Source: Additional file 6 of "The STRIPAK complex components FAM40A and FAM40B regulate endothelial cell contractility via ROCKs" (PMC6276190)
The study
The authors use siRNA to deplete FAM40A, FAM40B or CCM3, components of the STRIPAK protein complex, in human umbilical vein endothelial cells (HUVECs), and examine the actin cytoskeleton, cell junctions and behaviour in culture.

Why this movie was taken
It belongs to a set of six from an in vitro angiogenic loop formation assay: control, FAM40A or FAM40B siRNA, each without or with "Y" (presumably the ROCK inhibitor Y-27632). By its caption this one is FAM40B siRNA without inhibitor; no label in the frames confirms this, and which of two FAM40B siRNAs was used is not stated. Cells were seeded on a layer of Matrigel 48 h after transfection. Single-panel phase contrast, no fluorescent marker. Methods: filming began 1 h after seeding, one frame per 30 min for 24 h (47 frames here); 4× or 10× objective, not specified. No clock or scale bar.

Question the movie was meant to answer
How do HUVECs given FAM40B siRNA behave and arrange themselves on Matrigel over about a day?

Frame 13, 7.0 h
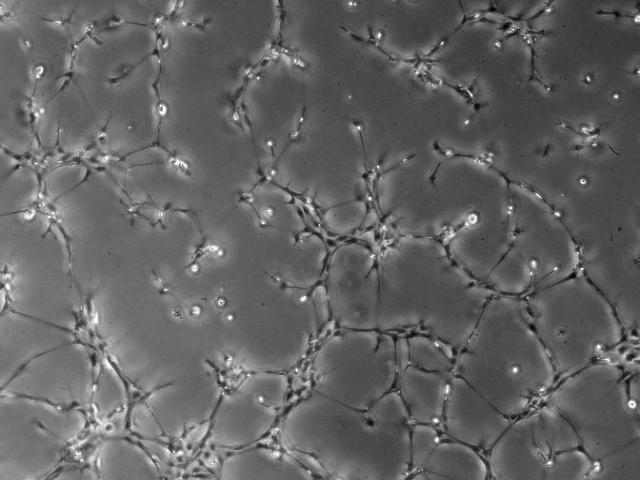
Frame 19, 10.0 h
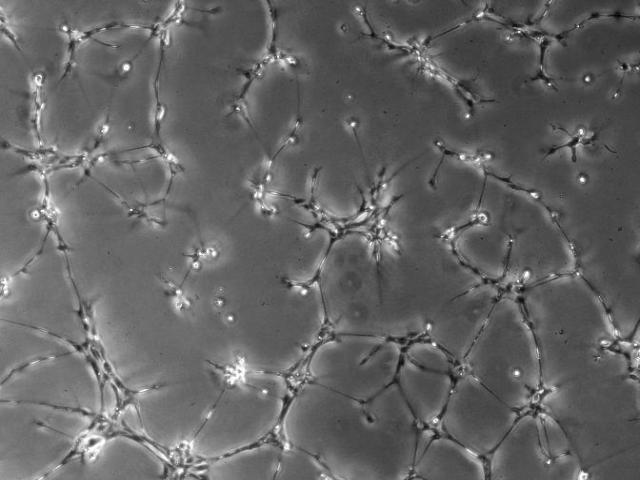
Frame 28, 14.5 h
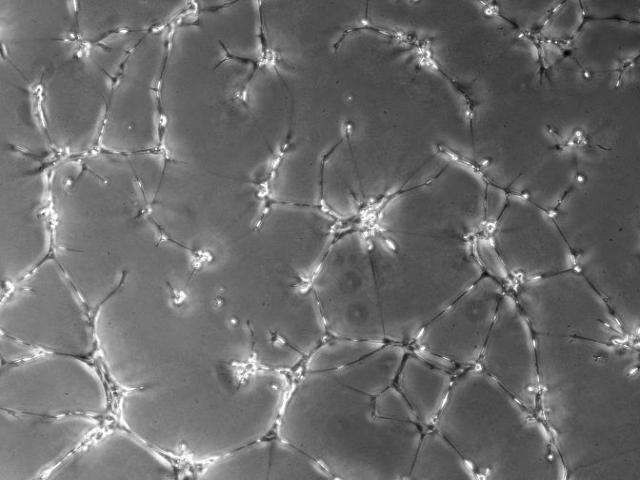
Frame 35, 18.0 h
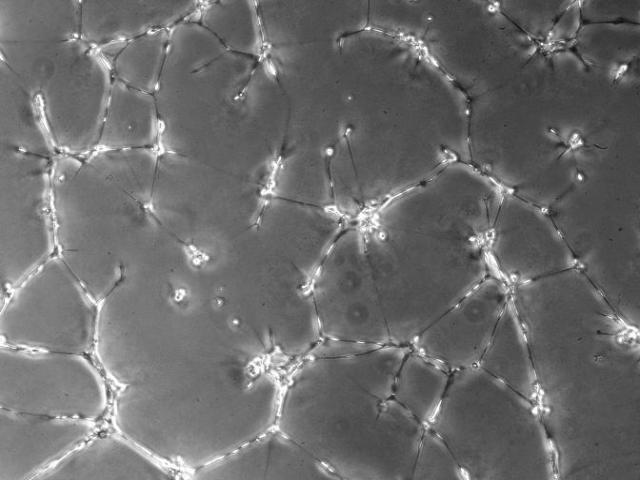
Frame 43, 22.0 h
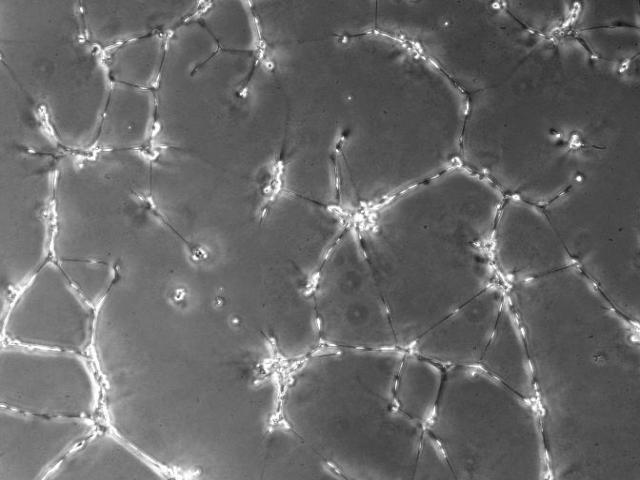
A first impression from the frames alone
A lone flat cell stays in place for about 20 h and becomes the waypoint for a multicellular cord. Seen: a single dark, angular cell sits alone in bare gel from about 3.5 h. It gains a process toward the arched cord by about 7 h, reaches the star by about 11.5-12 h, and a thick cord then builds along this route. A dark body is still at nearly the same point at 24 h, although neighbouring cord cells have become narrow and refractile and the nodes around it have moved. Inference: one firmly attached, weakly contractile cell may act as a fixed anchor that sets where a later cord runs. This differs from the note, which treats the bridge only as a late repair. A mixed siRNA response, with this cell less affected, is another possible reason for its different look. Its identity is inferred from its constant position and dark contrast.

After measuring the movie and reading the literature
A lone cell becomes part of a cord
In one Matrigel film, one of nine isolated flattened blood-vessel cells appears to stay within about 10 pixels of one spot and is built into a cord joining two cell clusters; the other eight did not, and nothing shows that this cell acted as an anchor.

The anchor claim needs ablation, nuclear labels and adhesion and myosin staining. None can be run on this unlabelled film. The one population test that could be run gave no clear support, so the claim is narrowed to a single cell.

When endothelial cells are scattered on Matrigel they pull themselves into cords. The first reader picked out one lone cell in a bare gap that seemed to hold its place for 20 hours and become the midpoint of a thick cord.

The event is partly there. An object sits at that spot from the first frame, spreads by about 3.5 h, sends a process to the arched cord by 6-7 h, and is met by a process from the star at 10-11 h. Its tracked position changed by a net 5.8 pixels between frames 6 and 47, never more than 10, with negligible drift. The cord thickened on this line.

Three corrections matter. The cell is small and often bright-centred between frames 18 and 31; a large dark body appears only from frame 32. A dark front from the star merges with it at about frames 33-35, so its identity after that is uncertain. A direct strand from star to arch was present from frames 13-15 and zipped into the same cord.

Late on, the cell moved less than the arch tip, but so did the cord beside it, and the cell had drifted and partly returned. The direct strand joining the cell's route is the best evidence for an influence on the path.

Of nine dark lone objects at 3.5 h, chosen without regard to outcome, only this one behaved as described. Without it, such objects ended on the final network 2 of 8 times against 0.9 expected (p 0.23), and all isolated objects 8 of 44 against 9.0. Excesses do appear in some other films, which counts for lone cells predicting network position, but cells simply becoming the network would do the same. Similar-looking events were seen in 2 of 18 preselected objects, in 2 of 5 other films: control and siFAM40A. So it is not particular to FAM40B depletion.

The paper reports transient protrusions, collapse into groups and fewer loops, not this event. Links across gaps, later followed by cells, are described on compliant gels.

I conclude that one stray cell was probably incorporated as a stepping stone. Its attachment, contractility and causal role are untested.

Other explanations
1. Fixed, weakly contractile anchor that sets the cord's path (about 8%). Tests it needs: ablation, nuclear labels, and adhesion and myosin staining; none can be run on this film. The test that could be run, whether lone spread cells predict cord position, gave no clear support: excluding the selected cell, hits on the final network were 2/8 vs 0.9 expected (p 0.23), 0/5 vs 0.8, 3/9 vs 1.2 (p 0.09) and 2/10 vs 1.1 (p 0.31) at frames 6, 8, 10, 12. All isolated objects: 8/44 vs 9.0 at frame 6 and 5/34 vs 8.1 at frame 8. Including the selected cell, dark objects gave 3/9 vs 1.0 (p 0.04), 1/6 vs 0.8, 4/10 vs 1.4 (p 0.02), 3/11 vs 1.3, uncorrected. The numbers are too small to exclude a modest effect. For the anchor, and against my reading: excesses occur in other films: all objects at frame 6 siFAM40A 24/64 vs 13.7, siFAM40A+Y 23/66 vs 7.5, siFAM40B+Y 6/37 vs 2.7; dark objects siFAM40A+Y at all four frames, siFAM40B+Y at frames 8 and 12, control at frame 8, control+Y at frame 10, but not at the other frames. A network made of those same cells would also produce such an excess, so it does not show anchoring.
2. A different cell occupies the point after about frame 31 (about 15%). For: the dark front merges as contrast jumps. Against: position changes in small steps.
3. Focus or thickness makes a cord vertex look dark: possible contributor, not separable in one-plane phase contrast.
4. A less-depleted cell: untestable here; similar-looking events in control make it unnecessary.

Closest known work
Nearest: PMC4133044 (opened, passages read): a mechanical model and bovine endothelial time-lapse on compliant gel, in which strain lines bridge a gap and cells then follow that path. Same: a link across a gap is later populated. Differs: no lone stationary cell as waypoint; it states that such restructuring was not observed in cited HUVEC cultures. PMC6327038 (opened): endothelial cells recruit and condense Matrigel as networks form; aligned fibres may guide extensions. Differs: no single-cell waypoint in passages read. PMC6834294 (opened): contractility patterns Matrigel, holes enlarge, clusters break and retract. Differs: coarsening, no link formation. PMC2528254 (opened): simulated networks in which large lacunae subdivide by sprouting. PMC6276190: source paper. Left as new: only one unlabelled example of a lone cell in the path of a later cord.

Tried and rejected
Stage drift: rejected. Absolute-texture tracker jumped to a bright neighbour at frame 47; dark-blob track used. First population test had too coarse a mask, with final network covering up to 58% of the frame; replaced by a stricter mask and local matched nulls. Dark-object test repeated without the selected cell, which removed the nominal significance. Patch tracking along the cord has an aperture problem and differs from the kymograph, so co-motion is only suggestive. Literature searches found no direct match, which does not prove absence.

